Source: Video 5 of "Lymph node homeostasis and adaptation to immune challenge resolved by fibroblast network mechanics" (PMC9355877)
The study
The authors ask how fibroblastic reticular cells (FRCs), which form a connected network through the mouse lymph node, contribute to the mechanics of the tissue at rest and as the node enlarges after immunization. One method is to cut the network with a laser in live tissue slices.

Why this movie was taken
It is one of a set of laser cuts made at day 0, day 3 and day 5 after immunization; this is day 5. Mice (Pdgfra-mGFP-CreERT2) were immunized under the skin with ovalbumin in incomplete Freund's adjuvant. Inguinal nodes were cut into live slices 200 µm thick and imaged at 37 °C. Green is membrane-targeted GFP expressed in Pdgfra-positive fibroblasts (FRCs); other cells and matrix are not labelled. The yellow line, labelled 1, marks the cut site, a connection between FRCs away from cell bodies. The cut was made with a pulsed 760 nm laser in a single z-plane, 1 s after imaging began. Single panel, 50 frames, about 0.52 s per frame, about 25 s in total. Scale bar 10 µm.

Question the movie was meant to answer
What happens to the FRC network when one connection is cut at this stage, where, and how fast?

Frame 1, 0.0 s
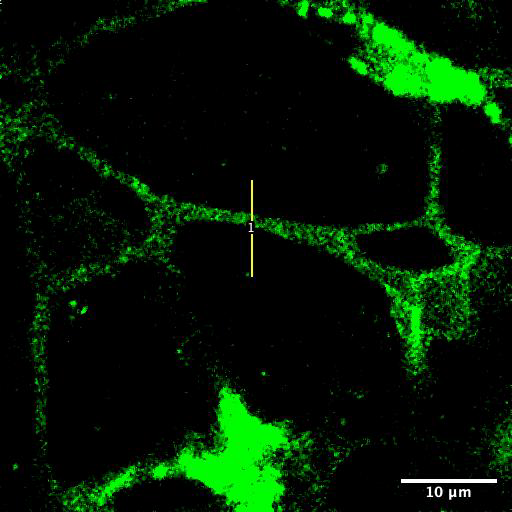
Fibroblastic reticular cells (FRCs) build the lymph node's scaffold by joining their processes into a three-dimensional network. Membrane GFP outlines these cells here, with bright masses that are probably cell bodies or thick overlapping parts of them, and thinner processes meeting at branch points. The dark spaces are not empty: in a living node they are packed with lymphocytes, unlabelled here. From other work, FRCs also ensheathe collagen-rich conduits, contract through actomyosin, and relax when CLEC-2 on dendritic cells engages their podoplanin, letting the node expand [PMC6899512, PMC8325952]. Five days after immunization, the node should be enlarged and its network stretched by added lymphocytes. In a separate study with a different laser-cutting setup, network tension at days 4 and 8 of inflammation was almost double the resting level [PMC9355878].

The laser is about to sever one connection and so test how much tension it carries. Loaded ends should spring apart, with initial speed reflecting tension relative to drag, and distance also reflecting elasticity and anchorage.

The network is still intact. The target process, roughly 1-1.5 µm thick, runs unbroken for nearly 20 µm between a branch point on one side and a fork around a small gap on the other. Its fairly straight course and the angled junctions fit a network under tension, but shape alone cannot prove it or separate cell contractility from stretch by surrounding tissue.

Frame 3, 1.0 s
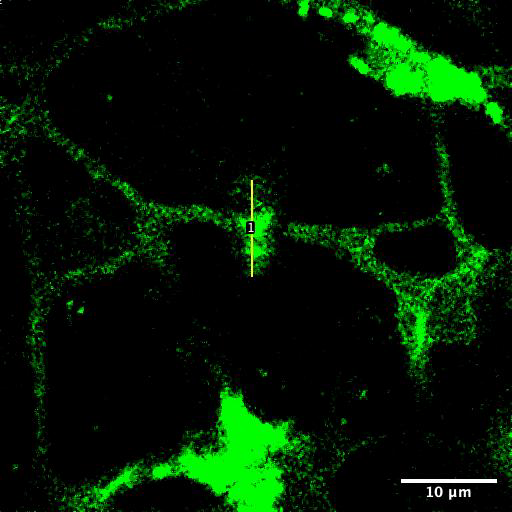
The laser has severed the FRC process, and its two sides have sprung apart, so this connection was probably carrying tension. Nothing moved by 0.5 s, and by 1.0 s the branch point on one side and the fork on the other had retracted about 1.0 and 1.4 µm in opposite directions. The fork's speed was therefore at least about 2.7 µm/s, and the two junctions separated at 4-5 µm/s or more.

The retraction spread beyond the cut strand. The small gap behind the fork became rounder, from about 9.1 × 3.8 to 8.3 × 4.8 µm, shortening along the line of pull. Its far junction shifted about 1.5 µm, bending the process joined to it. On the other side, the processes beyond the branch point followed it by 0.3-0.4 µm. The large bright masses moved less than 0.1 µm, which rules out slice drift as the cause and suggests anchored parts of the network. This is too fast for signalling or new contraction and fits release of stored elastic stress, though a brief laser-induced bubble could add an outward push.

The bright patch at the cut is probably laser-damaged, autofluorescent material, not a surviving link: the fork's stump already ends short of it.

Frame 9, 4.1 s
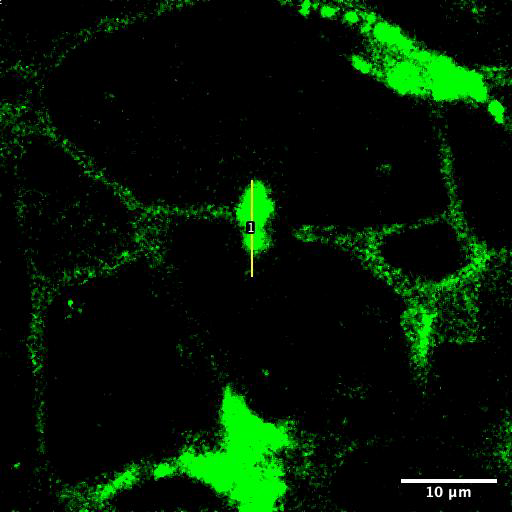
The severed network has moved from fast recoil to slow creep on both sides, faster at the fork. The fork and its stump drifted a further 0.8 µm or so from the cut over about 3 s, roughly 0.26 µm/s, about ten times slower than the first jump. The small gap kept rounding slightly, to about 7.9 × 5.1 µm, while its edges moved away from the cut nearly together, so neighbouring FRC processes are now largely being carried along. This two-phase response is typical of viscoelastic material: elastic stress releases first, then the remaining load is resisted by drag from matrix and packed lymphocytes.

The opposite branch point also receded, by about 0.3 µm, most of it by 2 s, so it had not finished recoiling at 1.0 s. The large FRC masses shifted about 0.1-0.15 µm toward the fork's side, so slow drift adds a little to the fork's movement and hides a little of the branch point's. The opposite stump still meets the damaged patch, which may also restrain it.

The patch brightened and filled in by about 2 s, probably as damaged material accumulated or condensed. The fork's stump stays separated from it and does not spring back, which argues against a transient bubble push as the main cause.

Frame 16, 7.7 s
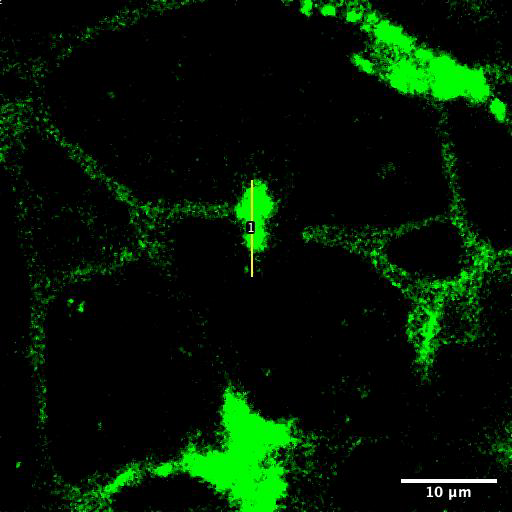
The FRC network is still creeping apart, but more slowly. From 4.1 to 7.7 s the fork and the near edge of the small gap moved about 0.6 µm farther from the cut, roughly 0.17 µm/s compared with about 0.26 µm/s before. The gap's far edge and the bright process below it moved about 0.4 µm, so the cluster is carried along but the gap still shortens, from about 7.9 to 7.4 µm. The large FRC masses shifted about 0.2 µm, with a component of the same direction, so part of this motion is probably slow slice drift. The remainder fits residual tension, perhaps from neighbouring strands, working against drag from matrix and lymphocytes.

The stump tip withdrew more, about 0.9 µm, and now ends in a blunt tip, so the stump itself may be shortening. Membrane resealing or rounding is plausible, but active actomyosin pull cannot be excluded.

The opposite branch point held its place or receded slightly while the masses drifted the other way. Relative to them it crept about 0.2-0.3 µm from the cut, so this side is relaxing too. Its stump still meets the damaged patch, which did not follow the drift, as if the stump were holding it. No new process bridges the break.

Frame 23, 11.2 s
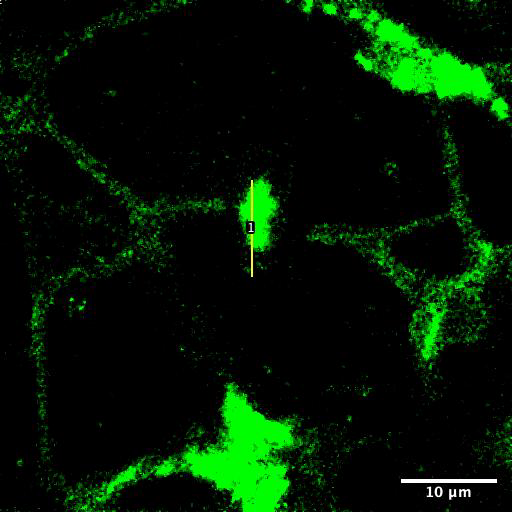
The opposite FRC stump has come away from the damaged patch, a second, smaller separation after the cut. Its membrane signal next to the patch faded at about 8-10 s, and the patch, held in place until then, began to move toward the fork's side. It has shifted about 0.3 µm since 7.7 s, faster than the 0.15-0.2 µm of the FRC masses. The patch was therefore probably tethered to this stump, and the weak remaining attachment gave way. Fading or a tip leaving the focal plane could explain the lost signal alone, but not the patch starting to move.

On the recoiling side, the fork and near edge of the small gap moved only about 0.3 µm farther from the original cut site in 3.5 s, roughly 0.1 µm/s. About half of that is shared with the drifting masses, so the true relaxation is slower still. The opposite branch point receded about 0.2 µm relative to the masses, so both sides are still creeping.

The fork's stump tip moved about twice as far as the fork, 0.6-0.7 µm, so the stump has shortened by another 0.3 µm or so. Rounding of its cut membrane, slackening or contraction could each do this. The break remains open.

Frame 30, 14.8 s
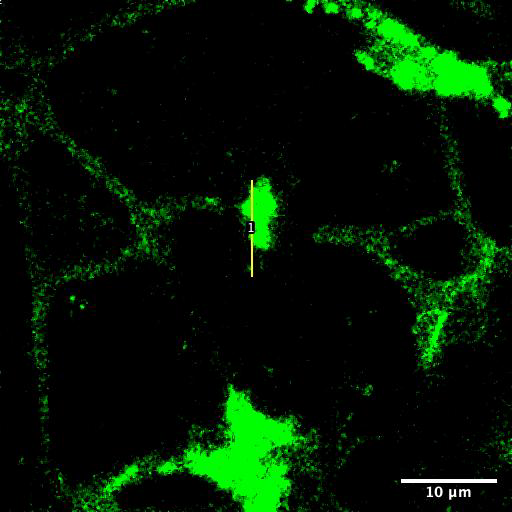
The cut network is close to a new mechanical balance, with the recoiling side creeping only slightly. The fork, both edges of the small gap and the bright process below moved about 0.3-0.5 µm farther from the cut in 3.6 s, roughly 0.1 µm/s. The damaged patch and the large FRC masses also shifted about 0.15-0.2 µm the same way, so much of this is probably slow tissue or slice drift, and the true relaxation is smaller. The gap has become slightly rounder still, about 7.0 × 5.6 µm, so the early deformation has not recovered while the strand stays open. The stump tip again moved farther than its fork, about 0.6 µm, so the stump continues to shorten, though its ragged edge cannot say whether by contraction or by rounding of the cut membrane.

The opposite stump now ends more than 1 µm short of the patch, though its weak membrane signal still flickers. Its branch point holds its place while the surrounding masses drift toward the fork's side, so relative to them it has receded another 0.2 µm or so, and its other strands are probably still drawing it back a little. No process bridges the break, and these seconds are probably too few for FRC regrowth.

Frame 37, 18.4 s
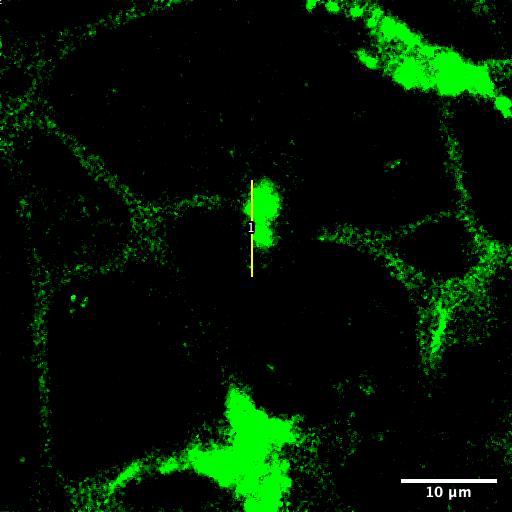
The severed FRC network has nearly stopped relaxing. The fork, stump and small gap moved about 0.3-0.6 µm farther from the cut in 3.6 s, but the damaged patch moved about 0.3 µm the same way and the large FRC masses about 0.1-0.2 µm. The space between patch and stump tip hardly widened, so much of this motion is probably shared tissue creep or slice drift, with little tension-driven recoil left.

Summed over the earlier steps, slow creep has carried the fork at least as far as the first jump did, even though the jump was over ten times faster. Initial speed is therefore the cleaner sign of pre-existing tension, since the later distance mixes viscous relaxation with drift.

The gap stays rounded and the opposite branch point stays put, which fits a balance of forces across the remaining strands. The break is still open. The stump's changing tip outline is within signal flicker and shows no resealing or regrowth.

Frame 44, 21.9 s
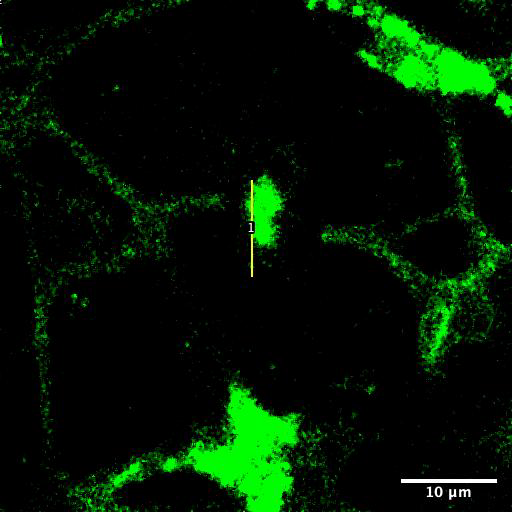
The FRC network has essentially settled into its new mechanical balance, with no clear tension-driven recoil left. The fork, small gap and process below it shifted only about 0.2-0.3 µm over 3.5 s. The large FRC masses and the damaged patch moved about 0.1-0.2 µm the same way, so most of this is shared tissue creep or slice drift. The strand joining the gap to the upper mass keeps its length and slant, so the neighbours that probably took up the lost load are no longer visibly changing shape.

The opposite stump now ends about 2.5 µm short of the patch, confirming that the patch is not a surviving link. Much of this space opened because the patch, once free of the stump, moved with the drifting tissue by 0.8 µm while the branch point kept its place. The rest probably reflects a shortened or bleached stump, or a tip out of the plane, since this stump has dimmed far more than the one at the fork.

The stump tips lie roughly 10 µm apart, with no regrowth between them. That distance includes strand lost to the laser and stump shortening, so it overstates the elastic recoil.

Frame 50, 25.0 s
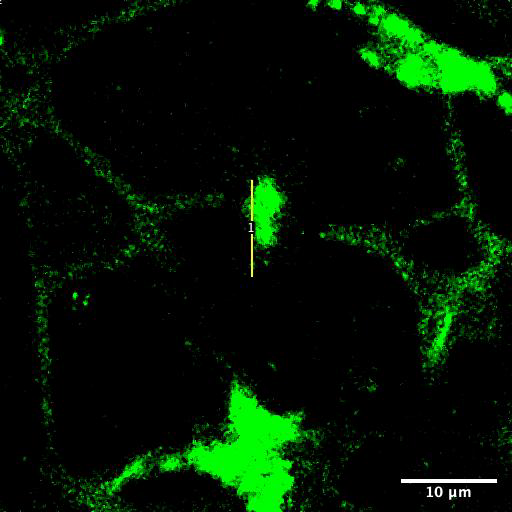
The cut FRC network did not visibly change over these last 3 s, so it has reached a near-steady mechanical balance for this timescale. The recoiled stump's tip stayed where it was, and the small gap behind it kept its rounded shape. The process below the gap shifted no more than about 0.2 µm, little more than the 0.1-0.15 µm of the large FRC masses, so no separate recoil can be resolved. The remaining strands have probably taken over the load.

The break is still about 10 µm between visible tips, with no bridging or regrowth, as expected if repair needs minutes or longer.

Together, the movie shows that this connection was probably under tension at day 5. The two junctions ended about 5.6 µm farther apart than before the cut, a measure that shared drift cannot change. Over 40% of that came within about half a second and reached the neighbouring junctions; the rest was slow creep on both sides, somewhat greater at the fork. One cut cannot separate actomyosin contraction from passive stretch, or show whether tension differs from day 0 or day 3.

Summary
Fibroblastic reticular cells (FRCs) form the node's load-bearing scaffold: joined processes share force across branch points, with unlabelled lymphocytes packed between them. At 0.0 s the target connection was intact and fairly straight. Between 0.5 and 1.0 s, just after the cut, its branch point and opposite fork sprang apart by about 1.0 and 1.4 µm. The gap behind the fork shortened and rounded, so load had passed through neighbouring junctions. Fast elastic release then gave way to slow creep. The distance between the two junctions, which shared drift cannot change, had grown by about 2.4 µm at 1.0 s, 3.5 µm at 4.1 s, 4.3 µm at 7.7 s, 5.0 µm at 14.8 s and 5.6 µm at 25.0 s. By 18.4-25.0 s little separate recoil remained, so the surviving strands had probably taken up the load.

The FRC masses drifted about 1 µm toward the fork's side during the movie. The opposite branch point, which appeared nearly still after 2 s, therefore crept about 1.0-1.4 µm away from the cut relative to the tissue, against about 1.4-1.7 µm for the fork. Creep was two-sided. At about 8-10 s the opposite stump came away from the damaged patch. No regrowth bridged the break.

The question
The movie answers this partly. Cutting one FRC connection at day 5 makes both sides recoil within about half a second, then creep for tens of seconds. The response is greatest at the adjoining junctions, reaches the next processes, and is small at the large FRC masses. The 0.0, 1.0 and 4.1 s frames show release and spread; 11.2-25.0 s show slowing. The connection was therefore probably under tension. Initial speed is only a lower limit, combined junction separation exceeding roughly 4-5 µm/s, because the jump fell between frames.

In the companion day 0 and day 3 movies, the junctions nearest the cut separated by only about 0.5 and 0.3 µm in the same first frame. The laser also left bright material there, so its presence does not by itself bring a large outward push. This fits higher tension at day 5, and separate work found recoil speed almost doubled at days 4 and 8 of inflammation [PMC9355878]. One cut per day, through strands of different length and geometry, cannot establish the difference, give absolute tension, or separate contractility from passive stretch.

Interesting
1. The damaged patch stayed fixed while the tissue drifted, then began moving at about 9 s as the opposite stump's signal beside it faded. A weak remnant, perhaps membrane or conduit matrix, may have tethered it and then failed. Confidence is moderate, as the stump also dims and may leave the plane. Labelling conduit collagen and imaging in three dimensions during the cut would test it.

2. The bright process below the gap tilted: its upper end moved about 0.8 µm in the jump and its lower end 0.3 µm, reaching about 3.5 and 2.3 µm by the end. The gap rounded from about 9 × 4 to 7 × 5.5 µm. Junctions may pivot and redirect load to other strands. I am confident of the shape change, less so of the load path. Cutting a second strand after settling, with volumetric imaging, would test this.

3. The fork's stump shortened by about 1 µm during the creep, its tip withdrawing faster than the fork itself. Slackening of a stretched strand, rounding of the cut membrane or actomyosin contraction could do this. Confidence is moderate for the shortening and low for its cause. Repeated cuts with ROCK or myosin inhibition, with actin and membrane both labelled, could separate these.

